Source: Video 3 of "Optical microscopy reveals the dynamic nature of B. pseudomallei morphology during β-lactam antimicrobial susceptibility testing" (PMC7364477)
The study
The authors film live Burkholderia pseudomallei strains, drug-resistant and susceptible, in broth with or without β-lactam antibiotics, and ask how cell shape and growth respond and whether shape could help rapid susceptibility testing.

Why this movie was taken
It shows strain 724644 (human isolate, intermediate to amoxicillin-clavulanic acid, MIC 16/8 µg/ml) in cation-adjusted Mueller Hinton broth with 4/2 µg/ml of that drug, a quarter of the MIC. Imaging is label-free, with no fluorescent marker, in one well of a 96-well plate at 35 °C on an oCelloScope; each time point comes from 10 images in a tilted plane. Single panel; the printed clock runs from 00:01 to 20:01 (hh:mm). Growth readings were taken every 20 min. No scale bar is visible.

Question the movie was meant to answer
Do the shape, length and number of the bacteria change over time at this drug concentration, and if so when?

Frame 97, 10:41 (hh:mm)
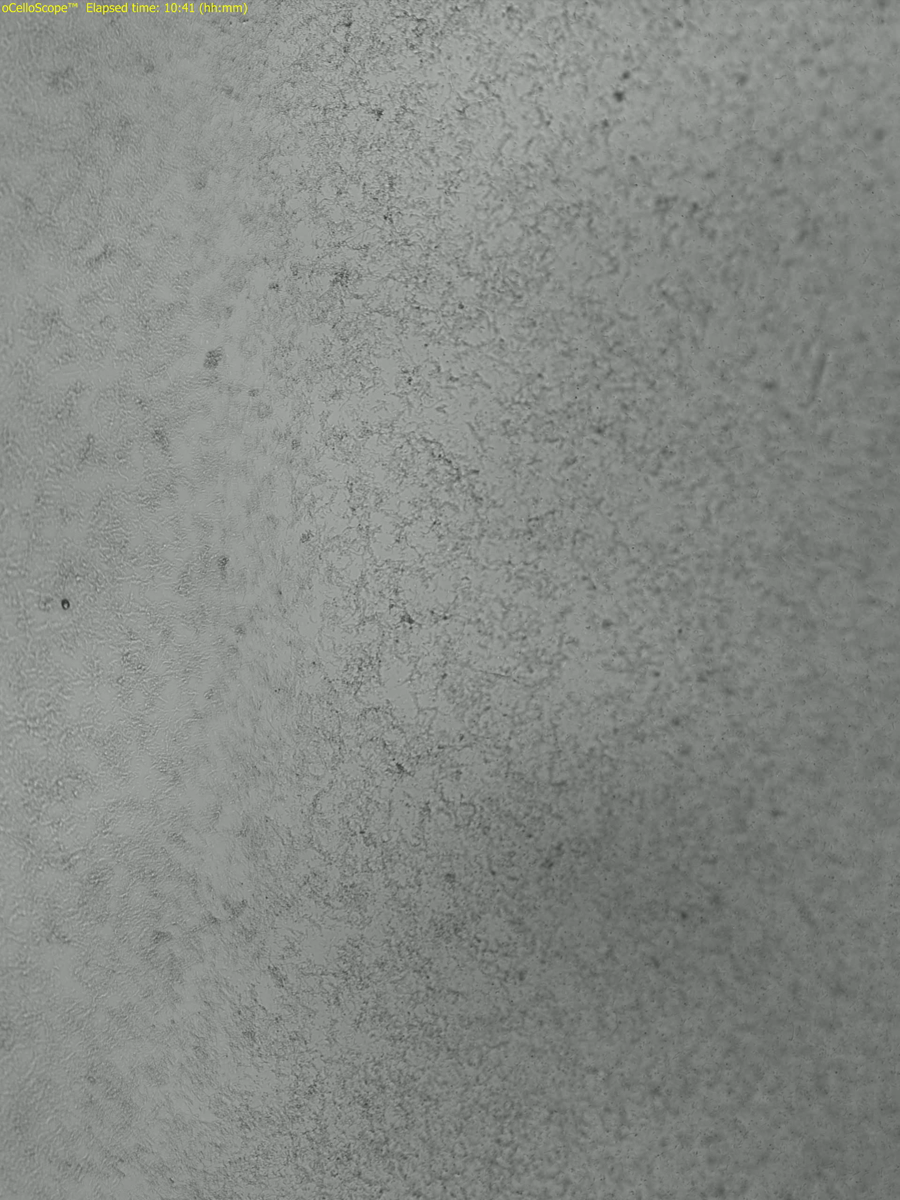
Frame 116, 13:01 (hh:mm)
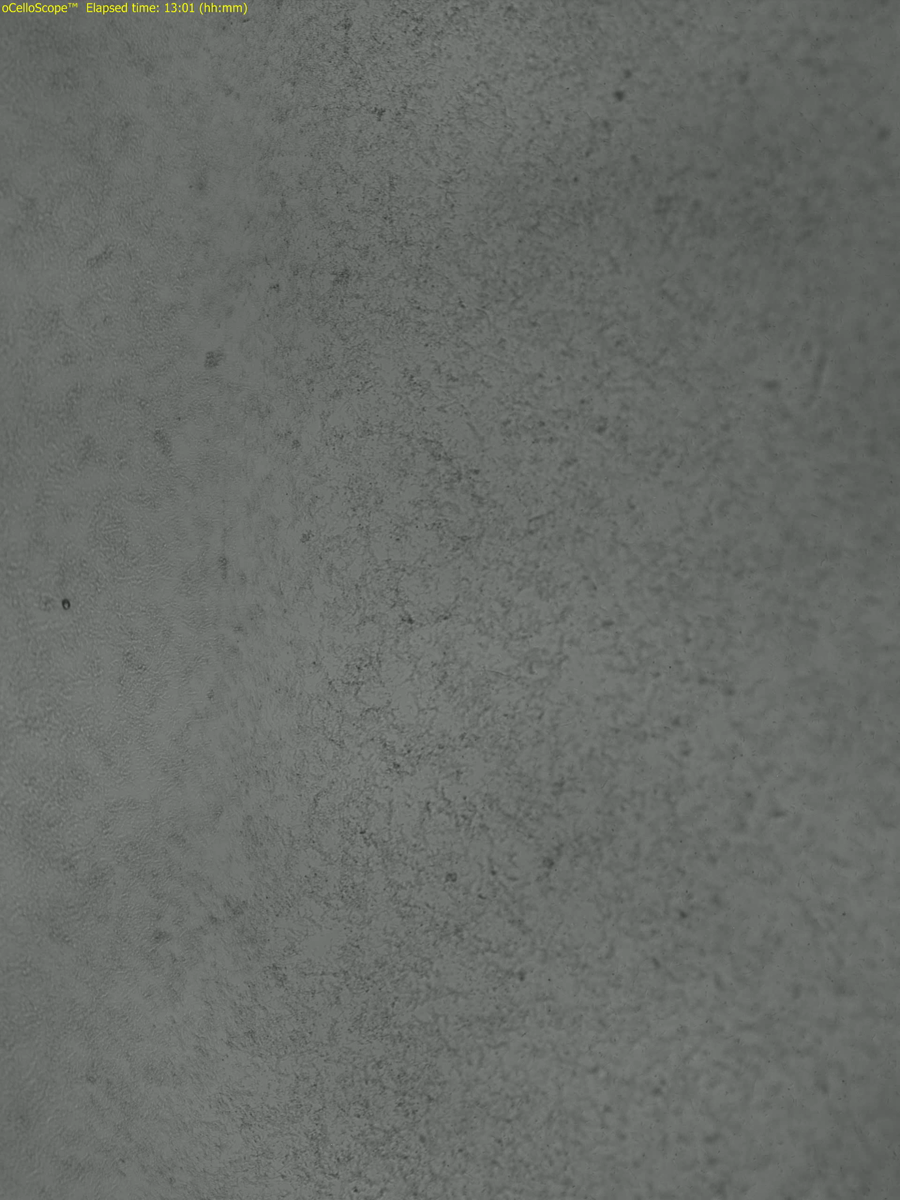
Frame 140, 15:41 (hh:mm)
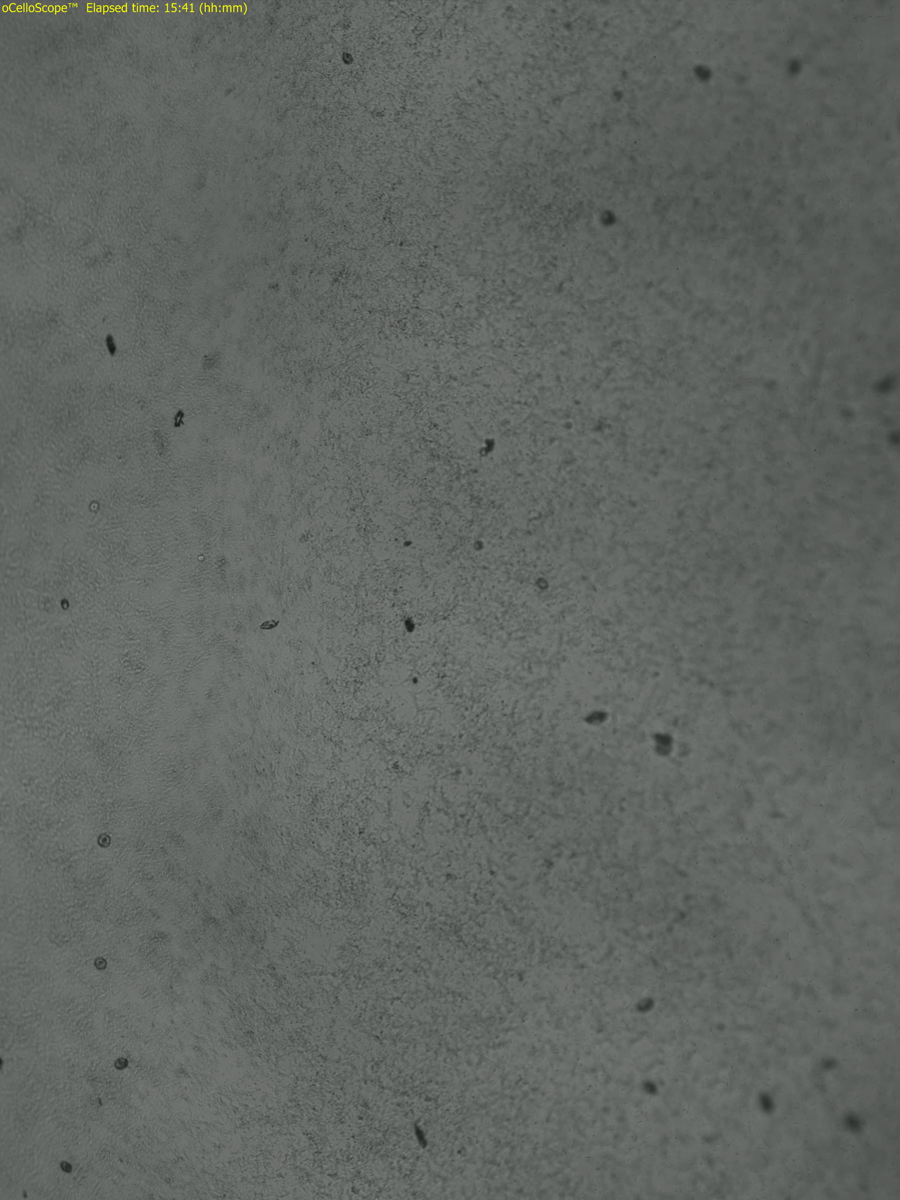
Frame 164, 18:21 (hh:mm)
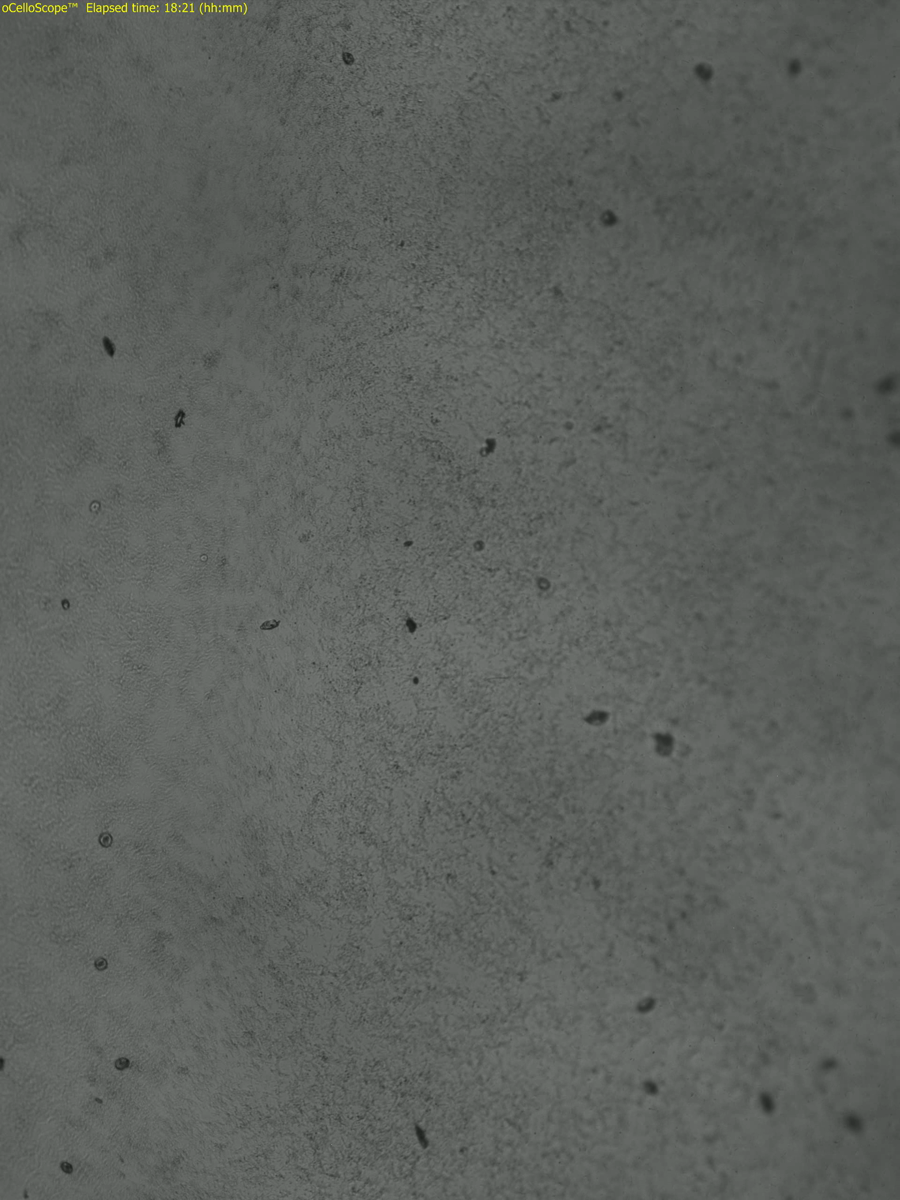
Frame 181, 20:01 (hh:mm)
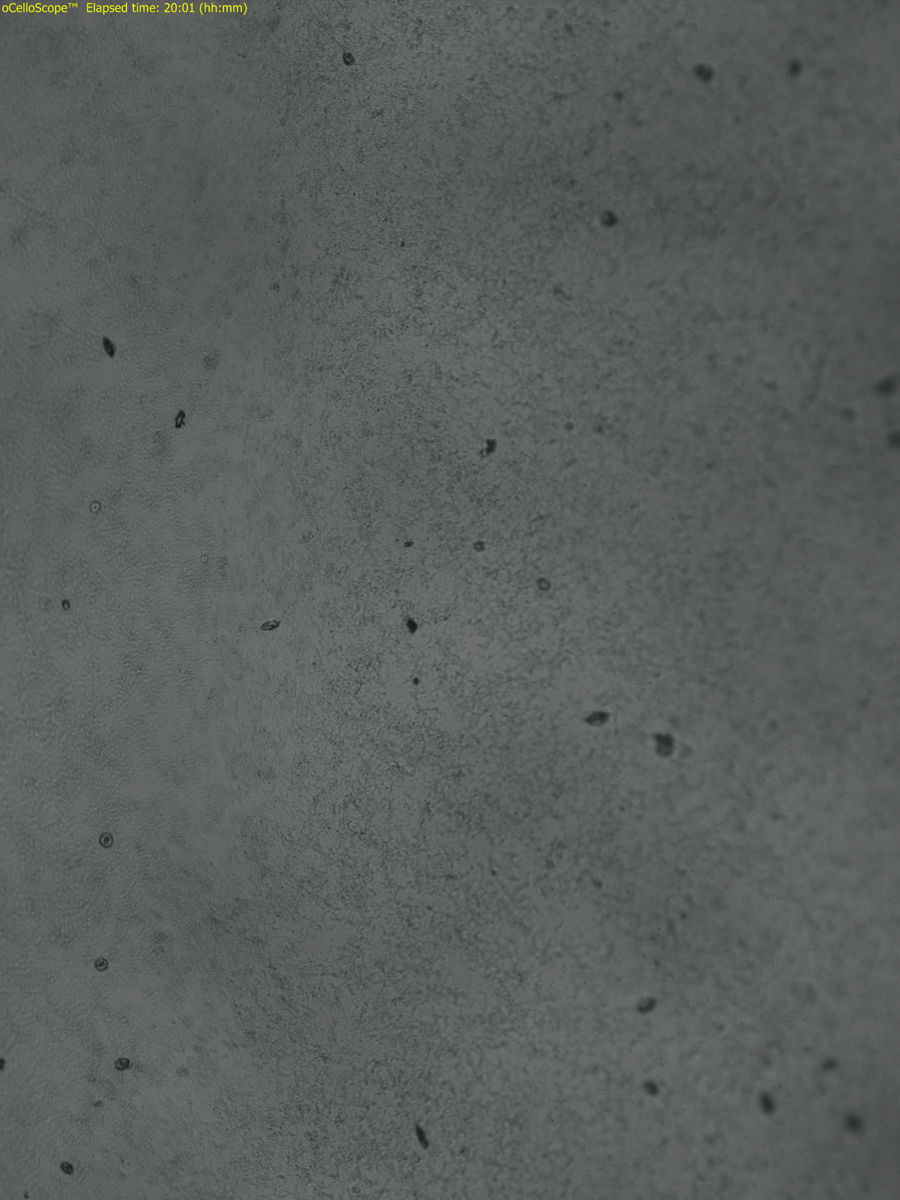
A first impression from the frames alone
One synchronous burst of compact bodies at the moment turbidity levels off. Seen: compact bodies are absent through 13:01, appear as specks at about 13:20, reach full number by about 14:20, enlarge at a falling pace, then stop near 18:00 without dissolving. The start coincides with the first levelling of shading (13:20 to 14:00). Known: one nucleation burst followed by slowing growth is typical of precipitation from a limited supersaturated supply, and some Burkholderia make quorum-controlled oxalate (PMC5028181). Inference: entry into stationary phase pushes the broth past a solubility threshold, by oxalate release or alkalinisation, so precipitation may be an optical marker of a metabolic switch. Another turbid well in the study does the same, which argues against a drug-specific effect.

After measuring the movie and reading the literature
Crystals, probably calcium oxalate, appear when growth stalls
In 2 of 6 filmed wells, the two that became densest, a single wave of crystal-like bodies appeared around the time the culture stopped getting denser; their shapes suggest calcium oxalate, but no chemical test was made.

First, what is missing: nobody tested the chemistry, pH, oxalate or a sterile well, so cause and mechanism are inference.

What is seen is clear. As the quarter-MIC well of B. pseudomallei 724644 stops darkening, 28 compact bodies grow in place from specks. Of these, 27 are first detected between 13:01 and 14:01; their area rises fast, slows, and is nearly flat after 18 h. Steep darkening ends at 13:21. Early cell clumps are a different population: they peak near 7 h and almost vanish before the burst.

The same event occurs in 1 of 5 other movies, Additional file 4, which shows the clumping, unelongated cells described for the drug-free Video 2. There 90 bodies appear, with median detection an hour later than in the main well; that well also levels about an hour later. The drug is therefore probably unnecessary. The match to levelling is loose: 12 of 90 bodies are detected while that well is still darkening. Two other wells show no such bodies by the same detector, one followed to 27.7 h; a third has 7 irregular patches that look like cells, and a fourth was judged by eye. None is sterile.

Shape suggests the substance. One of 90 bodies in the drug-free well is a square pyramid with a bright cross; neighbours are rimmed ovals and bilobed forms. These are textbook habits of calcium oxalate dihydrate and monohydrate. The main movie has similar ovals but no square crystal. After about 22.7 h the square crystal rounds and loses 36% of its area while two tracked ovals do not change, as expected if dihydrate gives way to monohydrate; that is one crystal. Elsewhere in that well 18 of 90 bodies dip more than 20% below peak area, mostly near noise. A mass balance needs 0.1 to 0.6 mM calcium, within this broth's usual supply, but pixel size was assumed.

Burkholderia secrete oxalate under quorum control, and mutants lacking it fail in stationary phase as ammonia accumulates (PMC5028181). Secretion into calcium-adjusted broth would cross a solubility limit once and give one burst. Phosphate minerals from alkalinisation are the main rival.

So the observation is confirmed; precipitation is strongly supported; oxalate is likely; the metabolic-switch claim is a correlation in two wells of one strain. The paper does not mention the bodies in the parts read, and Figs 2, 3, 4 and S1 do not resolve them. Since oxalate release by the genus is known, this is a new case of a known kind.

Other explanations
1. Struvite or calcium/magnesium phosphate from ammonia-driven alkalinisation (about 18%). For: peptide-grown B. pseudomallei probably alkalinises the broth late; same timing. Against: square bipyramid (1) with rimmed ovals and bilobed forms is an oxalate set; struvite usually gives coffin-lid, prism or X forms (established knowledge). Not excluded without chemistry. 
2. Drug or drug-breakdown precipitate (<2%). Against: more bodies (90 v 28) in the probable no-drug well; file order identity is probable, supported by the clumping, unelongated cells the paper describes for Video 2. 
3. Cell aggregates or microcolonies (about 5%). For: strain clumps; Fig. 3a at 20 h shows dark irregular patches. Against: clumps had dispersed before onset; bodies grow in place with rims and one with facets. 
4. Gas bubbles (<1%). Against: facets, bilobed forms, fixed position. 
5. Evaporation or medium ageing without growth (about 5%). Against: 0 bodies in a lysing well followed to 27.7 h and 0 in a slow-growing well to 20 h. No sterile well. 
6. Focus or video artefact (<1%). Against: two wells, different onsets, stable over dozens of time points.

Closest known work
Nearest paper opened: PMC5028181 (passages), B. mallei Obc1 oxalate enzyme; states that Burkholderia oxalate secretion is quorum-sensing dependent and that mutants lacking it cannot hold stationary phase because of ammonia. Same: genus, growth phase, oxalate. Differs: enzyme biochemistry, no crystals or live imaging in the passages read. Left as new: crystal-like bodies filmed growing in B. pseudomallei susceptibility-test broth, timed against density in two wells. 
PMC3511722 (Goo et al. 2012): attempted, not available; known only via that citation. It could hold closer data. 
Abstracts only, not opened: PMC10576180, PMC8546246 (B. glumae oxalate counters alkalinisation in stationary phase); PMC4627732 (bacterial oxalate gene gives calcium oxalate crystals in Arabidopsis); PMC8401856 (weddellite and whewellite made chemically under fungal-like conditions). 
Five searches found no report of calcium oxalate crystals in B. pseudomallei broth; titles and abstracts of open papers only.

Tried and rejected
Late cell clumps: same threshold at all times shows clumps peak near 7 to 8 h and are nearly gone before the burst. Drug effect: probable no-drug well has more bodies. Clock or ageing alone: 0 bodies in files 3 and 7. File 6 late patches: look like filament and cell clusters. Pixel calibration from cell length failed: segmentation broke cells into fragments and depended on threshold (median 3 to 4 px at 2 h; 10 to 16 px for filaments), so a range was used. 'Stops without dissolving' holds for 27 of 28 in the main movie but not for the square crystal in the no-drug well. Onset strictly after levelling: rejected for the no-drug well, where 12 of 90 bodies are detected before the fall in brightness ends.

